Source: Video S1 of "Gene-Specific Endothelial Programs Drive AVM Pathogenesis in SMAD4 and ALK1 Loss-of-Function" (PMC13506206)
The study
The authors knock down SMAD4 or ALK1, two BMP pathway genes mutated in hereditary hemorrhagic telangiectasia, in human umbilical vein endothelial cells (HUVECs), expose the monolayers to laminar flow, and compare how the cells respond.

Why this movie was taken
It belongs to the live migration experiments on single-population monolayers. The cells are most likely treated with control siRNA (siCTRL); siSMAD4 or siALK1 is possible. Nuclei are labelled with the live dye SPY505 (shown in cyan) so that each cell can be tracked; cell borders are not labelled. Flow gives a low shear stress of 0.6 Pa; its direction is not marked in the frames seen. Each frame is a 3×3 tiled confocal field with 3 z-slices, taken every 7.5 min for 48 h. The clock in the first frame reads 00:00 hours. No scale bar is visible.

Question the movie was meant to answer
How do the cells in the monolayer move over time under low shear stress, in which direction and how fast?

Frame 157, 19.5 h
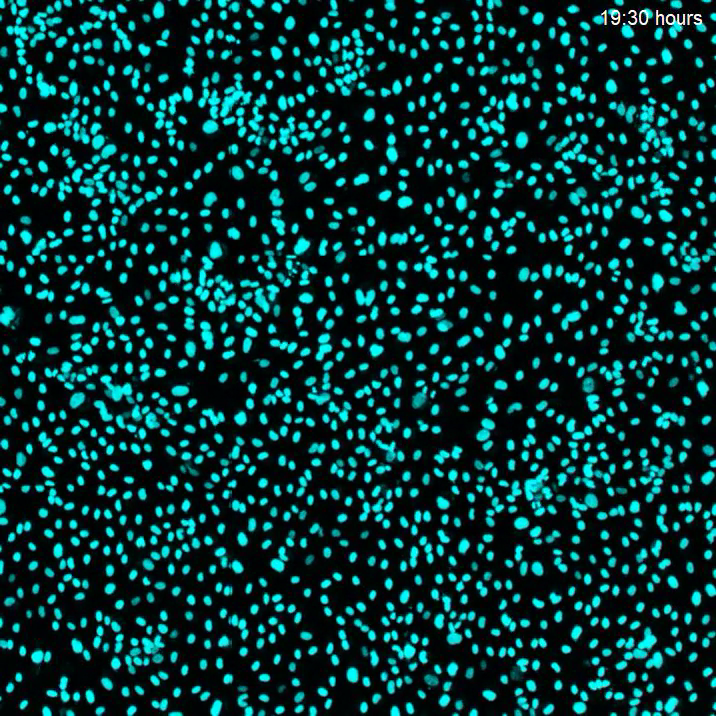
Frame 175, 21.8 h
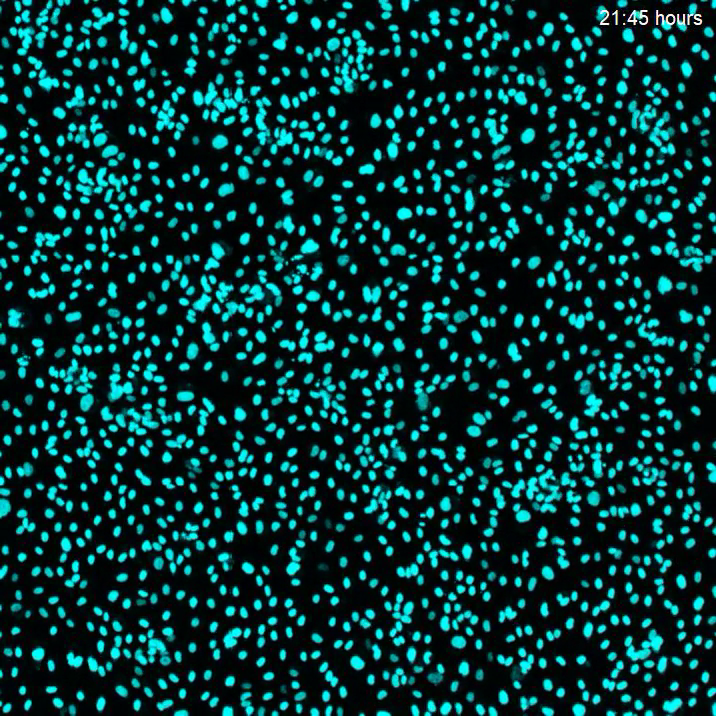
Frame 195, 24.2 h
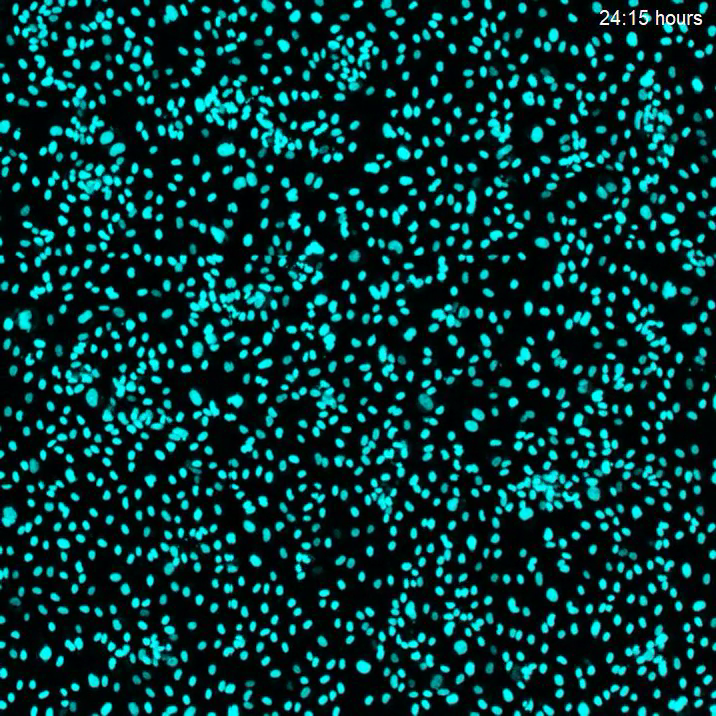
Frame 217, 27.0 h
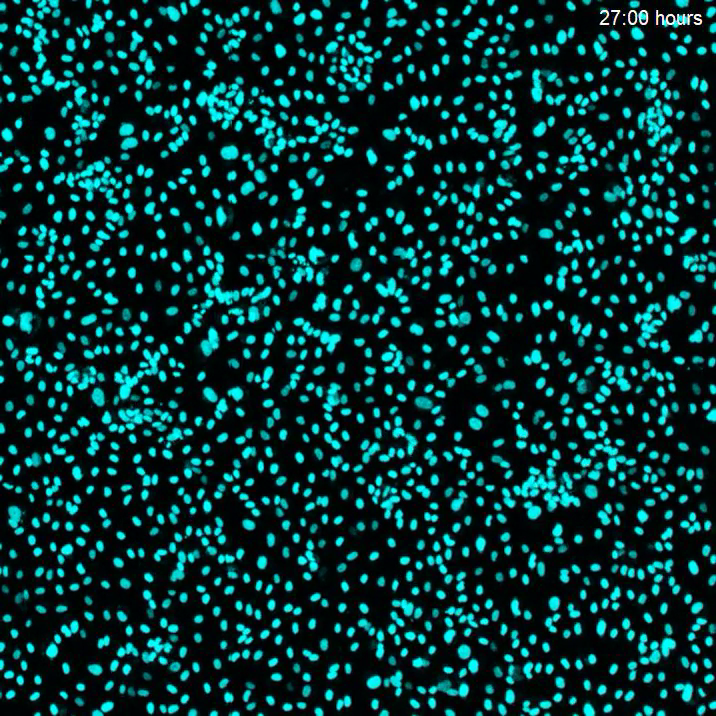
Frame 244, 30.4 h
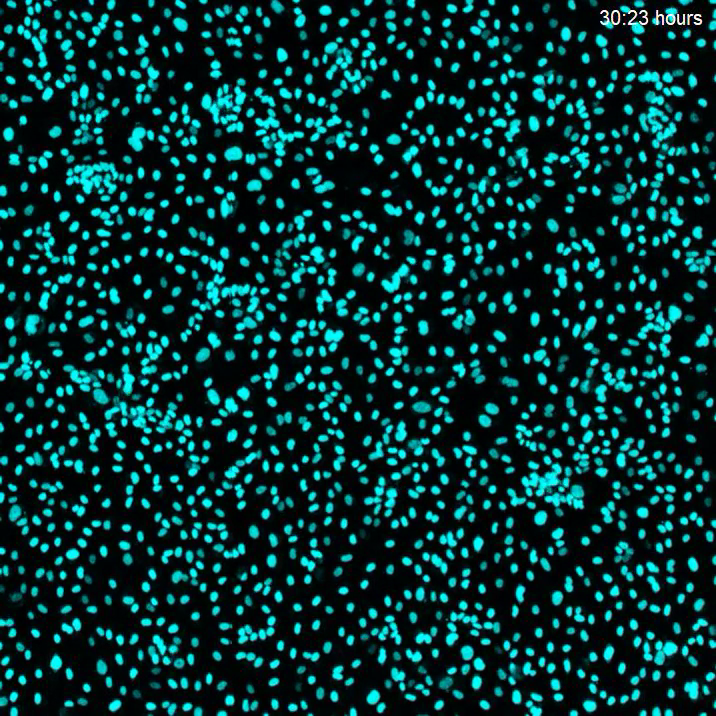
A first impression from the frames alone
A new knot forms where nuclear debris had lingered for half a day. Small bright specks, probably fragments of a dead nucleus, appear near 18.8 h and stay within about one nuclear length of the same place until at least 30 h. Pale and small nuclei curve around that place at 27-30 h. By 37-38 h a compact knot sits there, fed by an upright file of nuclei, and it persists to 48 h. The earlier notes treat the specks, rosette, column and knot as separate events; their shared position suggests one sequence. Possible causes are neighbours contracting around an uncleared corpse, slow efferocytosis that anchors cells, or a local substrate defect that both kills and traps cells. This is one site, so chance overlap with a crowded region is a real alternative.

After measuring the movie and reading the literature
Cell debris and later knot: link not shown
At one site a cell nucleus broke up in an already crowded patch and a small knot of cells later formed about two nuclear lengths away, but 24 hours after break-up only 4 of 10 such sites in three movies had gained more cells than the typical comparison spot.

Untested first: no marker shows apoptosis, engulfment or pulling by neighbours, and controls centred on living nuclei were not run. What follows concerns position, time and density only.

Seen at one site: a nucleus at about (288,270) breaks up between frames 150 and 154. Specks stay close by until about 31 h; the last ones then ride on two neighbouring nuclei and vanish. From about frame 300-310 a compact knot stands at about (305,255) and lasts to 48 h. Its area cover reaches the 99th percentile of places that began equally full.

The claimed link is weak. The knot lies about two nuclear lengths from the debris, and the number of nuclei at the debris itself is flat. Rough back-tracking puts at most 1 of 8 knot nuclei above the site earlier, so the upright file is not shown to feed it; most came from the left, where a crowd existed before the death. By count, the densest spot within 25 px is ordinary. A stitching seam at rows 255-258 cuts through the site and distorts shapes and counts.

The first reader's refutation test was run on three nuclear movies. By count, 6 of 12 fragmentation sites were above the median of matched controls at 12 h, 7 of 10 at 18 h and 4 of 10 at 24 h; mean z was near zero except 0.43±0.36 at 18 h. Area cover was more favourable, 5 of 11, 7 of 10 and 7 of 10, so a modest gain is not excluded. Of three testable sites with debris lasting 7 h or more, only this one was followed by a knot. The best comparison, in other3, emptied from 6.2 to 1.8 nuclei within 20 px in 12 h. One other3 site did gain density, with few specks left by frame 45.

The likeliest reading, about 70%, is shared crowding: a cell died at the edge of a moving crowd that later condensed nearby. Sites were already full before break-up (14 of 14 at r=20, 12 of 14 at r=30 by area), but random-point controls and speck detection both inflate that, so it is only supporting evidence. Nearest opened work: crowding and extrusion in epithelia (PMC12571905) and neighbours closing in on an apoptotic cell (PMC7810754).

The source text read covers migration only. Its figures were not supplied; the one supplement holds blots.

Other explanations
1. Debris or slow clearance anchors or draws neighbours, about 13%. For: time order, gain at this site, area measure leaning positive (7 of 10 at 18 and 24 h), fragments ending on neighbouring nuclei. Against: count measure 4 of 10 at 24 h; the longest comparison cloud emptied; count at the debris itself flat.
2. Local substrate defect that kills and traps, about 9%. For: debris stays while nuclei drift about 26 px. Untested: no transmitted light.
3. Seam artefact makes the knot, about 4%. For: the site straddles the row-255 seam. Against: it grows over hours on both sides and shows overlapping nuclei.
4. The large bright neighbour (305-312, 240-250) is the core that collects small cells, about 4%. For: its position. Untested at other large nuclei.

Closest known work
PMC12571905 (opened, passages), nearest: crowding triggers epithelial extrusion, and most extrusions occur in crowded regions. Same: cell loss in crowded places. Differs: MDCK epithelium, live extrusion, no fragments left in place.
PMC7810754 (opened, passages): neighbours push lamellipodia and an actin ring into the place of an apoptotic MDCK cell; at low density they crawl to it. Same: neighbours close in. Differs: corpse expelled; no lasting knot in the passages read.
PMC4859537 (not opened, abstract): HUVECs take up particles in a phagocytosis-like way. PMC5712531 (not opened, abstract): endothelial cells as non-professional phagocytes.
What is left as new: one HUVEC site under flow where fragments stayed about 14-17 h and a knot later stood beside them; no causal claim. No paper on a debris-seeded endothelial knot found in the searches.

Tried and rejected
First density script returned nothing; rerun. Testing the knot centre itself gives mostly 96th-100th percentile gains, rejected because that spot was chosen after seeing the knot. Count and area versions disagree for the peak within 25 px (38th-82nd against 75th-99th matched percentile); both kept. Event (633,30) is at my mask edge: still in the call-22 pooled z, dropped from a check. My earlier emphasis on death preferring crowded places is reduced, because nucleus-centred controls were not run. Seam as sole cause rejected. other3 (462,147) gained density (93rd-98th percentile at 12-24 h); viewed, it is a loose grouping with specks few by frame 45.

